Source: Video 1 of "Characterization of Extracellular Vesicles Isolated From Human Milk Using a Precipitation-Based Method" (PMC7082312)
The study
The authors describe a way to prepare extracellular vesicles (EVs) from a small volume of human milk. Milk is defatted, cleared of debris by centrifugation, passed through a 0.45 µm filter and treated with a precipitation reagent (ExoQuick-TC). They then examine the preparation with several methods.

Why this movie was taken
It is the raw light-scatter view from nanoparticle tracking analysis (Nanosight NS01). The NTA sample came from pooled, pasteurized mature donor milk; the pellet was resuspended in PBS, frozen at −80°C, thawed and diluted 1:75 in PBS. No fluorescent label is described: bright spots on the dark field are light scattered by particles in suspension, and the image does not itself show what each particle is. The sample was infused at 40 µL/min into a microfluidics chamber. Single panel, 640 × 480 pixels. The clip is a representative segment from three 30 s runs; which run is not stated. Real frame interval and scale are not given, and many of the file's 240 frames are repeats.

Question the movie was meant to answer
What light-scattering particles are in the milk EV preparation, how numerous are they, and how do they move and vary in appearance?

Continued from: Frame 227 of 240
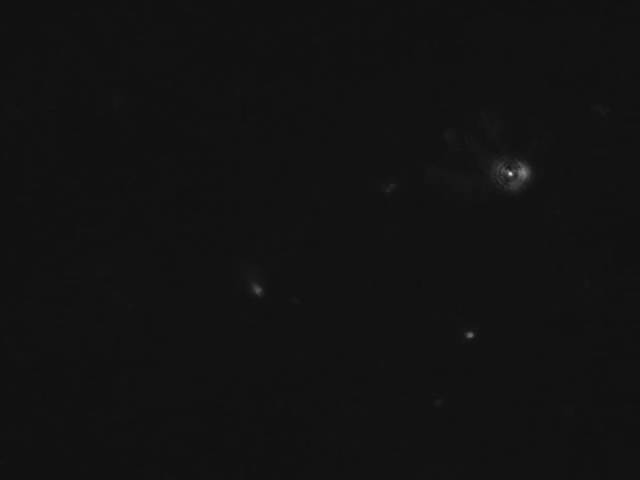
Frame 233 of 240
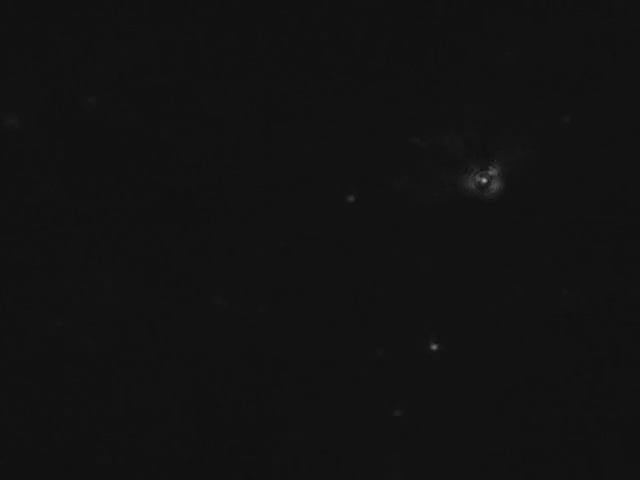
Infusion still drives the common drift, and this longer stretch separates steady lag from random steps. Five other particles, bright and faint, cover nearly equal distances, while the fringed scatterer covers only about 70–75% as much, falling behind fairly evenly throughout. Brownian excursions should partly cancel over several steps, so slower flow at its depth is the better explanation, though depth remains unmeasured. The newcomer now shifts sideways with the others; its earlier reversal did not persist, as a random displacement or centring error would allow.

The fringed scatterer's rings open into arcs, a notch splits their upstream side, and the whole pattern weakens around a core that dulls and then recovers. An irregular aggregate turning or changing depth is still likelier than breakage, since no piece is seen departing. The particle ahead closes from two faint points into one compact spot, again arguing against fragmentation, while the leading particle drops abruptly to a trace and stays faint.

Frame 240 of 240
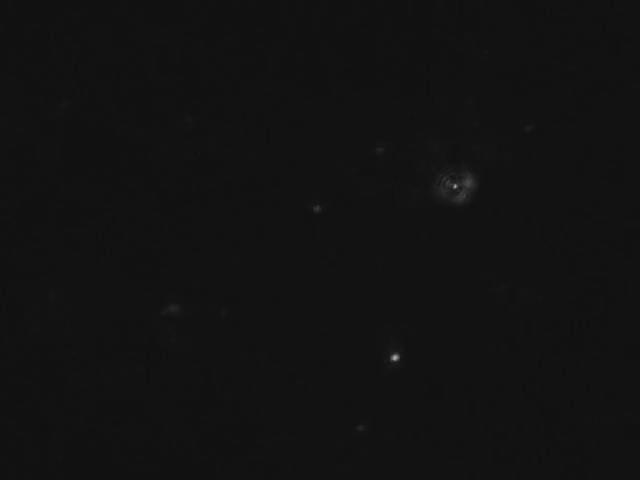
Infusion still carries all the particles together, and the fringed scatterer again covers only about seven-tenths of the newcomer's distance. The repeated shortfall further supports slower flow at its depth, although the particle ahead also lags slightly and the blurred leading particle travels farthest, so Brownian displacement and centring error still contribute.

The newcomer becomes the brightest compact spot and stays tight until it turns slightly oblique at the end, probably remaining near focus. Meanwhile the fringed scatterer's rings weaken and break up, then partly re-form around a dimmed core, consistent with an irregular aggregate turning or shifting depth. The faint point that has run beside its haze since frame 216 is distinct again and has pulled well ahead at nearly the common speed. Its nearly straight track, traced back, passes well to one side of the fringed scatterer instead of meeting it, so it is almost certainly a separate particle rather than a departed fragment.

The leading particle reappears, fades, returns and blurs again, so its faint state was not final. The particle ahead splits into two lobes and closes again. The clip ends with few scatterers in view, none identifiable as a vesicle from scatter alone.

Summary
Milk vesicles are normally released mainly by mammary epithelial cells. Here, material precipitated from pasteurized donor milk drifts through a laser beam, where infusion imposes shared motion and water molecules add Brownian displacement. At frame 8 only about six faint scatterers are detectable. A large speckled scatterer, probably an aggregate, enters at about frame 14, crosses the field, dims abruptly near frame 75, partly recovers and leaves intact at about frame 150. A stronger group enters from about frame 180. It includes a fringed scatterer that shows one or two cores and changing rings from about 196 to 240, without visibly shedding pieces.

Speeds over a few frames are uneven, but over frames 203–240 the fringed scatterer covers only about seven-tenths of the newcomer's distance in almost the same direction, at a speed that stays constant. The earlier speckled aggregate also trailed compact particles, by about a fifth. Across all long tracks, average speeds differ more than three times as much along the flow as across it. Diffusion should spread both directions alike, so flow that varies with depth is the better explanation, though depth was not measured. Single particles still wander sideways, as the newcomer does around 225–228, which looks Brownian. Brightness changed independently between particles, often within one frame, probably through turning or movement in depth.

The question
The movie answers this partly. It clearly shows a sparse, mixed population: small dim points (frames 8, 240), compact bright particles (190, 208), a speckled aggregate (37, 66) and a fringed scatterer (208, 218, 240). Motion is mostly shared drift, with modest individual departures. Appearance varies strongly: the fringed scatterer goes from full rings at 208 to opposed arcs at 218 and weak, broken rings at 240, while the particle ahead shows oblique lobes at 218 and one spot at 240. One diffuse scatterer comes up in mid-field within a single frame, at 160.

Roughly six to thirteen scatterers are visible at a time, depending on how faint a spot is counted, with most in the last quarter. Concentration and size cannot be derived without timing, scale, sampled volume and longer tracks. Scatter alone identifies none of them as vesicles, and casein micelles overlap them in size (PMC11648521).

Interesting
First, strong extended scatterers occur despite filtration (frames 14–150, 190–240), and both that were followed move slowly. They could be vesicle, casein or membrane aggregates formed during precipitation or freeze-thaw; settling toward slower fluid near a wall could explain their lag, but that is a guess. I am moderately confident of aggregates, but not of their composition or true size. Compare fresh and thawed samples, with casein dissociation, detergent and electron microscopy, and track at several focal depths.

Second, the particle ahead repeatedly splits into lobes and closes again (frames 214–240), as a fainter particle did at 117–126. It could be a tethered vesicle pair or a vesicle bound to protein, although interference from one irregular particle is as plausible. My confidence is low. Two-colour labelling of membrane and casein, or cryo-electron microscopy, would test this.

Third, strong scatterers arrive as a group (180–208) after a stretch holding mainly faint particles. Weak clumping or incomplete resuspension of the pellet could cause this, but so could chance. My confidence is low. Compare arrival intervals with a random distribution across all three runs, before and after gentle remixing, with beads and a PBS–reagent blank as controls.

